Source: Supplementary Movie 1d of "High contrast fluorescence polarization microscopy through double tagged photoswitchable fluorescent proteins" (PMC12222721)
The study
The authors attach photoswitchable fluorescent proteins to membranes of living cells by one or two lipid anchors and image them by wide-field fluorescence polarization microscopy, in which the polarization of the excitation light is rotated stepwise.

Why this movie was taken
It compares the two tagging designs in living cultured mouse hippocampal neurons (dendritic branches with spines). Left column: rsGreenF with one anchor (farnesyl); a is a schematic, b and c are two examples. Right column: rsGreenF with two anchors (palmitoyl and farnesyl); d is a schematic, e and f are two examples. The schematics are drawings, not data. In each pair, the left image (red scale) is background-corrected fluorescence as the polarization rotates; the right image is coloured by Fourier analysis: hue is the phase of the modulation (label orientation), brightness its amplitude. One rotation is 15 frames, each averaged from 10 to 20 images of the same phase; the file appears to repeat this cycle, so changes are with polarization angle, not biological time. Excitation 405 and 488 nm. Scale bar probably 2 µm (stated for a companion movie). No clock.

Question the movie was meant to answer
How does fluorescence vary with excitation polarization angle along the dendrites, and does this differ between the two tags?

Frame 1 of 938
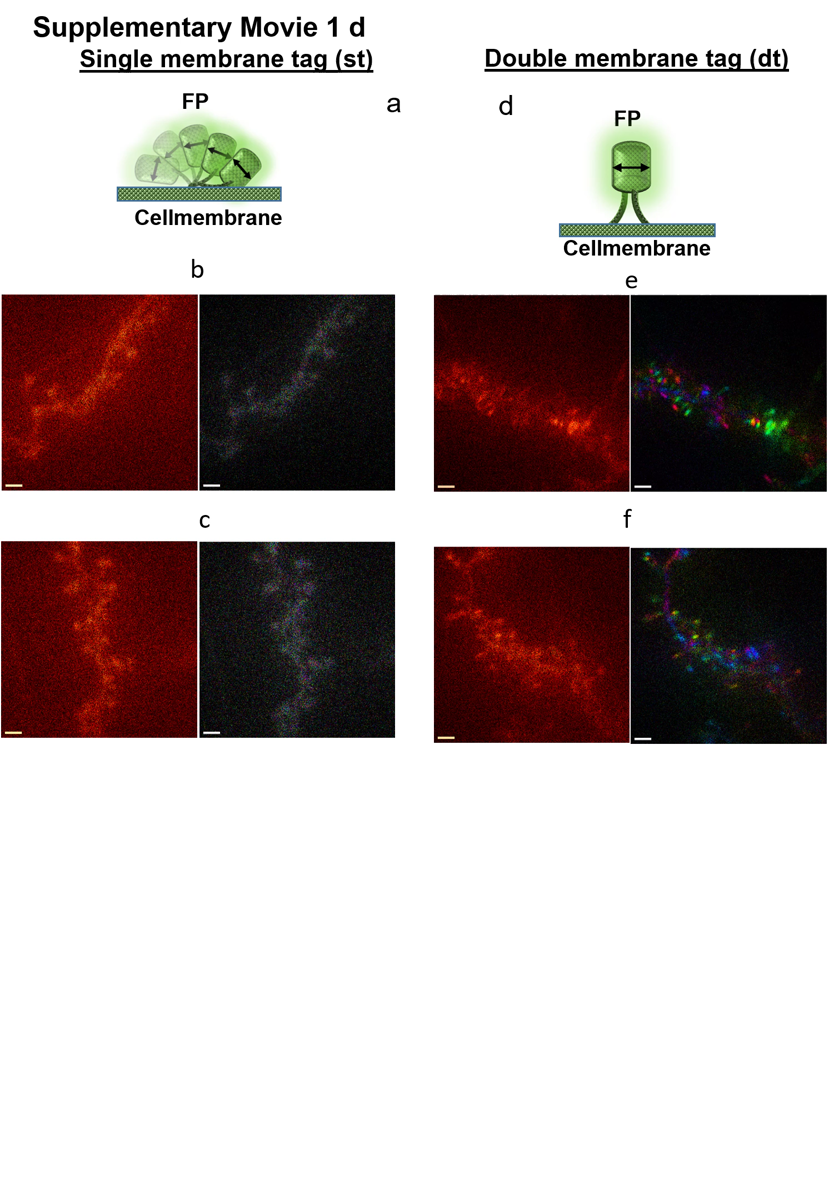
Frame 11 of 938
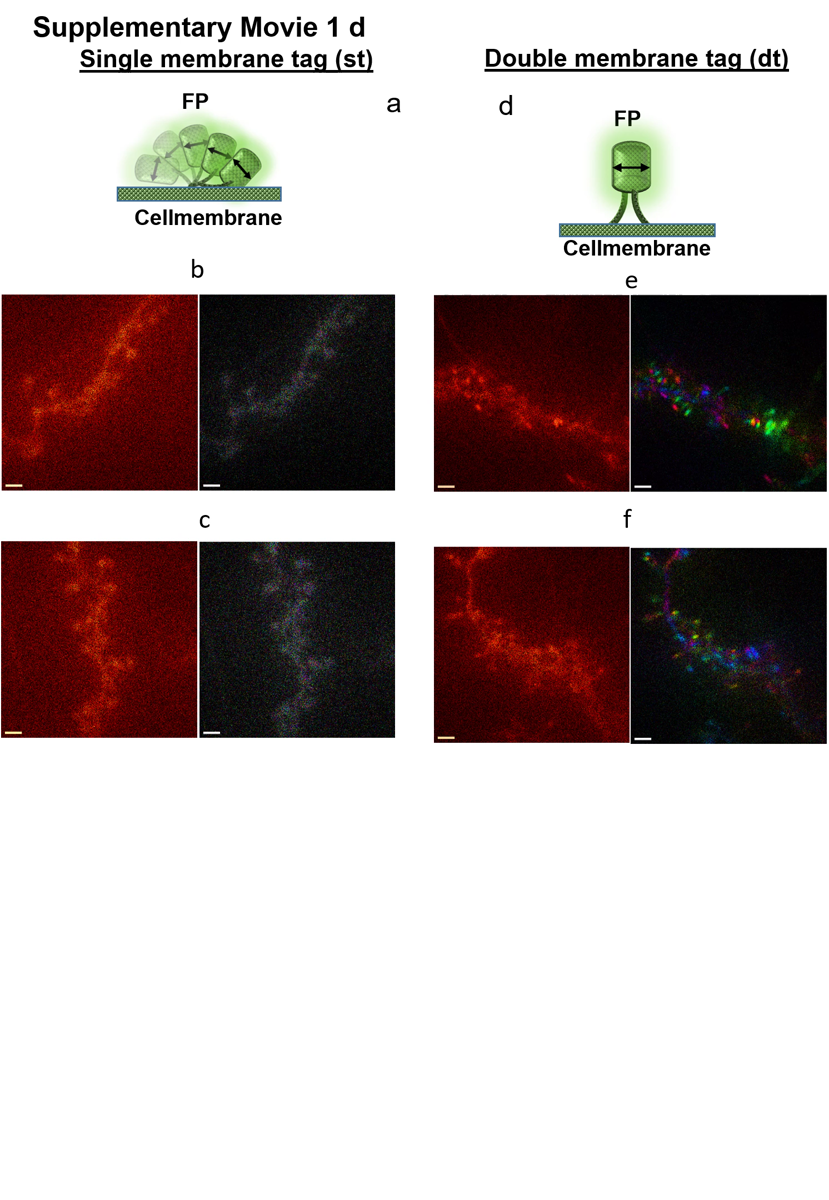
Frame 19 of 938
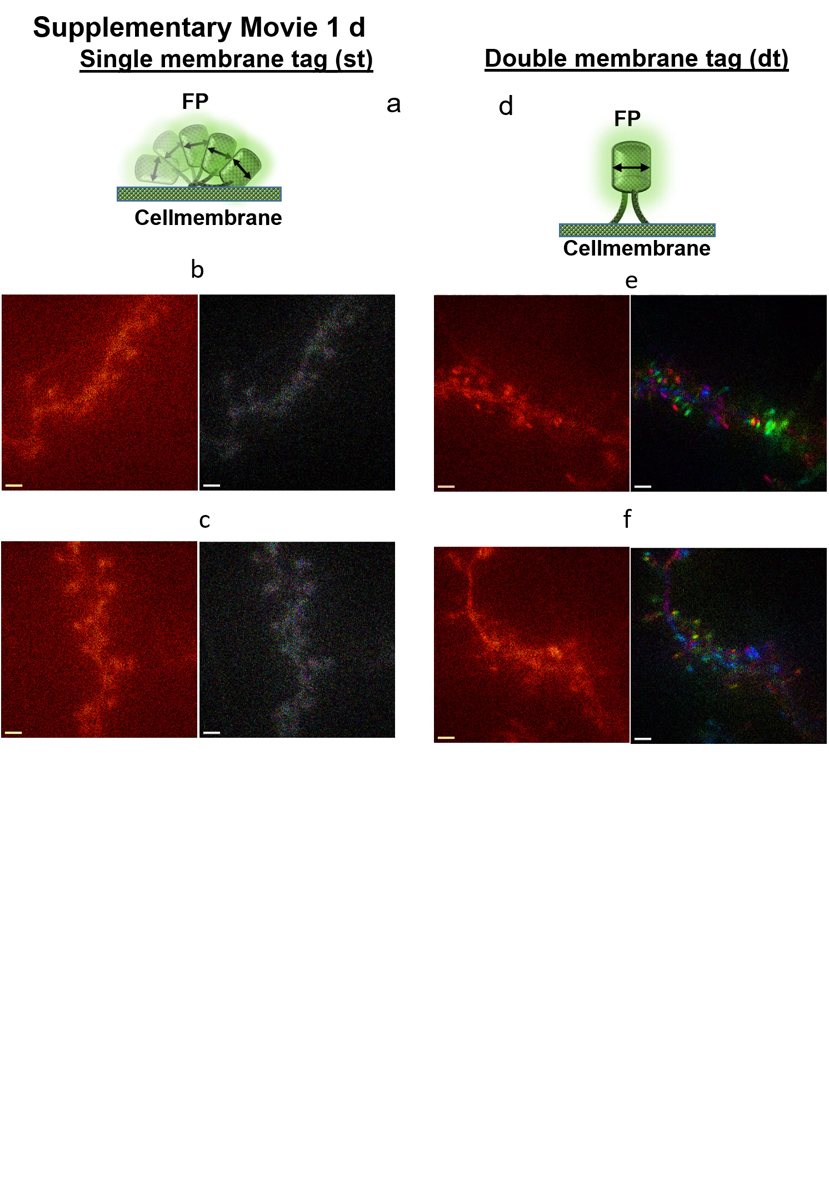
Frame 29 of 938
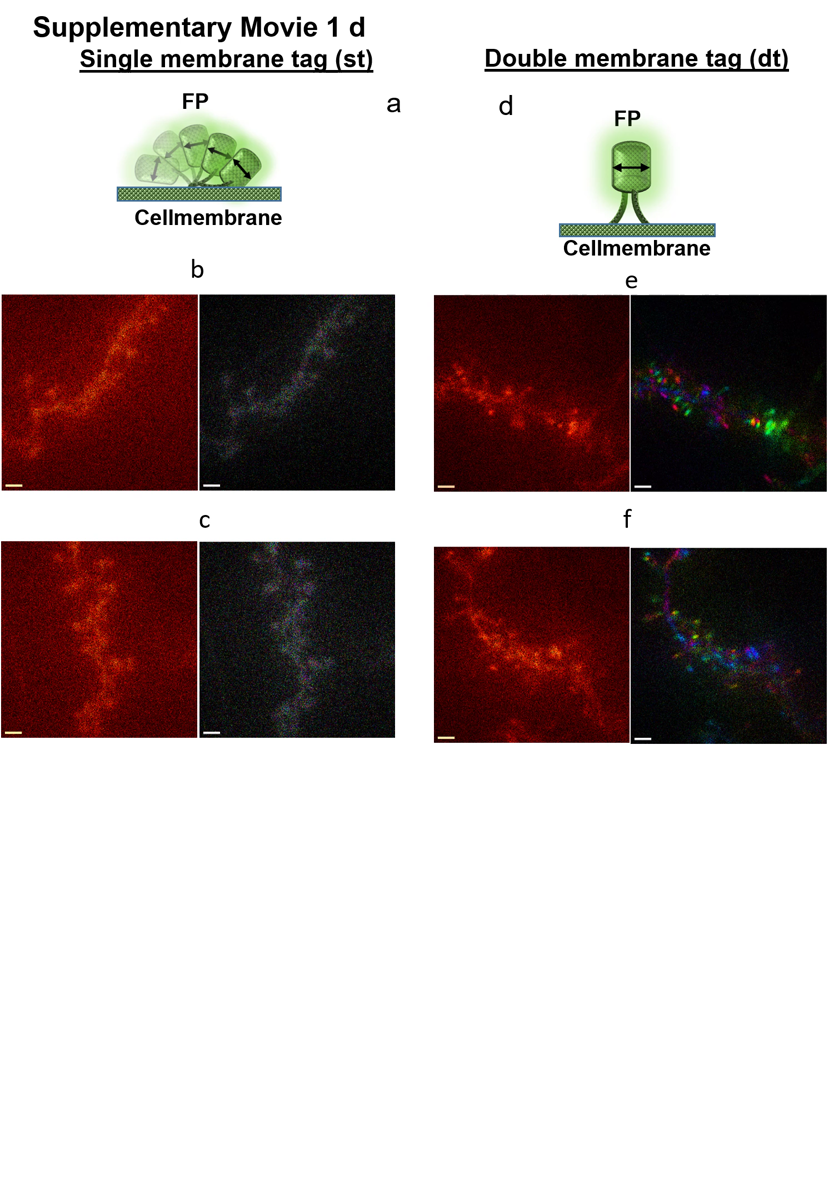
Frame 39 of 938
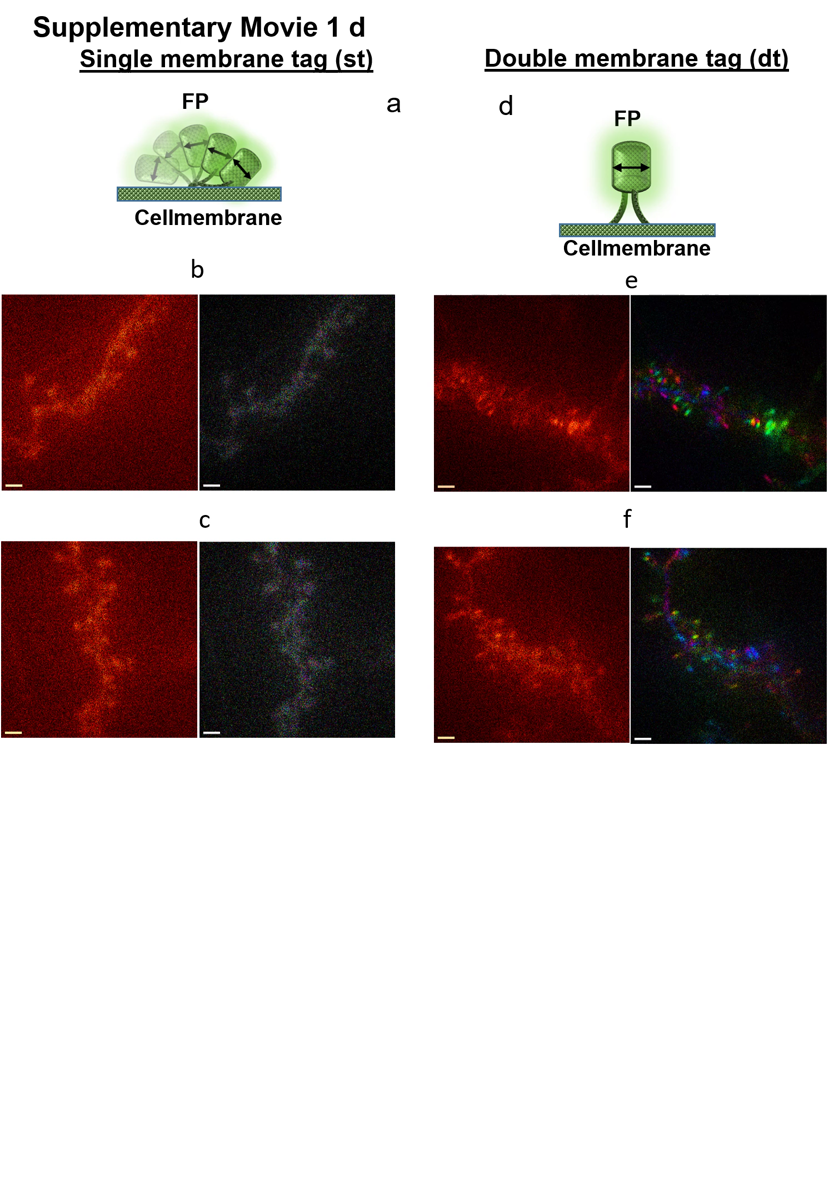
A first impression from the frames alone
The depth of the brightness swing may show that double-tagged dipoles lie nearer the membrane normal than the schematic suggests. The notes leave the dipole angle open because no polarization direction is displayed, but depth carries information without that reference. For an unresolved thin tube lying in the image plane, with dipoles free to turn about the membrane normal, averaging around the tube limits dipoles in the membrane plane to a swing of about one third of the mean. Dipoles along the normal could approach a full swing. An unresolved rounded spine should swing less still. The cluster in e falls to about a fifth of its peak (a swing near 67%), some spots in e and f reach about 70% and 54%, and the f neurite is conspicuous at frames 19, 134 and 171 but hard to see at frames 37, 39 and 337. Swings above one third in unresolved tubes would contradict flat-lying dipoles with free azimuth. Resolved steep edges and over-subtracted background could also give deep swings, so this is a lead, not a measurement.

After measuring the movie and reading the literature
Movie's deep flicker cannot reveal dipole tilt
The double-tagged neurons really do flicker strongly in this film, but in 3 of 3 spots in a companion film that could be checked the paper's own plots show only about 9-10% swing where the film shows 39-100%, so the film's depth of flicker, probably inflated by background removal, cannot tell how the fluorescent dipoles tilt.

The tests that this claim needs, raw counts along a verified thin tube and a known polarization direction, cannot be run on the movie. What follows shows why its displayed depth is not a substitute.

Neurons carrying the double-anchored protein flicker strongly as the excitation polarization turns (2 of 2 panels); single-anchored ones barely change (2 of 2). The first reader asked whether the depth of the flicker means that the absorbing dipole points nearer to the membrane normal than drawn.

The flicker is there. One averaged 15-step cycle repeats throughout. The e cluster swings by 0.47 to 0.81, twelve of twelve spots swing, and the one f neurite reads 0.46 above its flanks. But the numbers follow the background choice: spots give 0.25 to above 1, and the neurite 0.19 without background removal. It is about 0.7 um wide, so not a proven sub-resolution tube.

The reader's geometry is correct. My model gives a ceiling of 0.33 for flat, freely turning dipoles around a tube, 1.0 for dipoles along the normal, and 0.45 for flat dipoles if switching and readout both select by polarization.

The input fails. Methods describe a correction using each pixel's mean over the stack before phase averaging. Movie 1a shows regions that the paper also plots in counts. In 3 of 3 usable regions the film is far deeper: a HeLa membrane plotted at about 9% shows 0.83 to 1.00, a neuronal spot at about 9% shows 0.39 to 0.83, a vesicle at about 10% shows 0.46 to 0.63. The cell interior, bright in the paper's average, is dark in the film.

That mismatch is seen. Its cause, removal of constant light, is inferred, and so is its transfer to 1d, where no counts are plotted. Simulated floor removal deepens 9% to 28-48%, but predicts too much fixed pixel noise (1.57 against 0.29-0.42) and falls short of the membrane in 1a. In 1d the dendrite also remains visible at the trough, so removal is incomplete there.

The plotted swings of roughly 2 to 12%, read by eye, do not prove flat dipoles either, since out-of-focus light dilutes them. I found no measurement of the tilt in the paper's text. Bondar and colleagues measured tilt for eGFP with one or two lipid tags in rounded cells (PMC7881160).

Verdict: the displayed observation is confirmed, the interpretation is not supported, and the tilt is undetermined.

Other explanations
(1) Dipoles nearer the membrane normal, as the source of deep swing. FOR: the geometry holds: my tube model gives 0.33 for flat and 1.00 for normal dipoles; the one neurite reads 0.46 above flanks, over 0.33. AGAINST: depth is on a processed scale; plotted swings are only about 9-12% (Fig. 3g-j) and roughly 2-8% (Fig. 5 grey curves), by eye; without background the neurite reads 0.19; tube not verified as sub-resolution. Plotted values are diluted by out-of-focus light, so they do not exclude it. 5%. (2) Resolved steep or edge-on membrane. FOR: neurite about 0.7 um wide; edge-on patches with flat dipoles can approach full swing (inference). Not tested separately; 30% as contributor. (3) Parallel-polarised 405 nm switching with 488 nm readout steepening selection to cos4, flat ceiling 0.45, near the neurite's 0.46. AGAINST: fitted narrowing without the extra pulse is -0.13 to 0.18 (Fig. 5). 15% as contributor. (4) Drift, bleaching, splicing: unlikely as the cause, since one averaged cycle repeats and single-tag panels are steady; a within-acquisition drift before averaging cannot be tested.

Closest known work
Nearest: PMC7881160 (opened at passages), Bondar et al. 2021: dipole tilt and spread for eGFP with one (clmeGFP) or two (dlmeGFP) lipid tags from linear dichroism in rounded cells, checked by molecular dynamics. Same question and tag comparison; differs in protein, known polarization and geometry. I did not read out its angle values. PMC12222721 (opened): the source, modulation contrast but no tilt analysis found. PMC8720311 (opened at passages): polarization modulation of DiI in spines, absolute-angle calibration, warning about background; no double-tagged protein tilt in the passages read. PMC6795901, PMC9637731: search results only. Left as new: nothing biological; only a caution about reading depth from these films.

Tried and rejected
Reading depth with three background choices: answers from 0.25 to above 1. Per-pixel minimum subtraction as the exact algorithm: wrong static-noise level. A mean-subtract-and-clip version was considered but not simulated. Absolute polarization reference: none found in the movies or figures viewed; Fig. 5 curves were phase-shifted for plotting. Movie 1a ROI g: box landed on dark background, discarded. Scale-bar detection in a check wrong, redone for panel e in a check (panel f bar not detected; same size assumed).

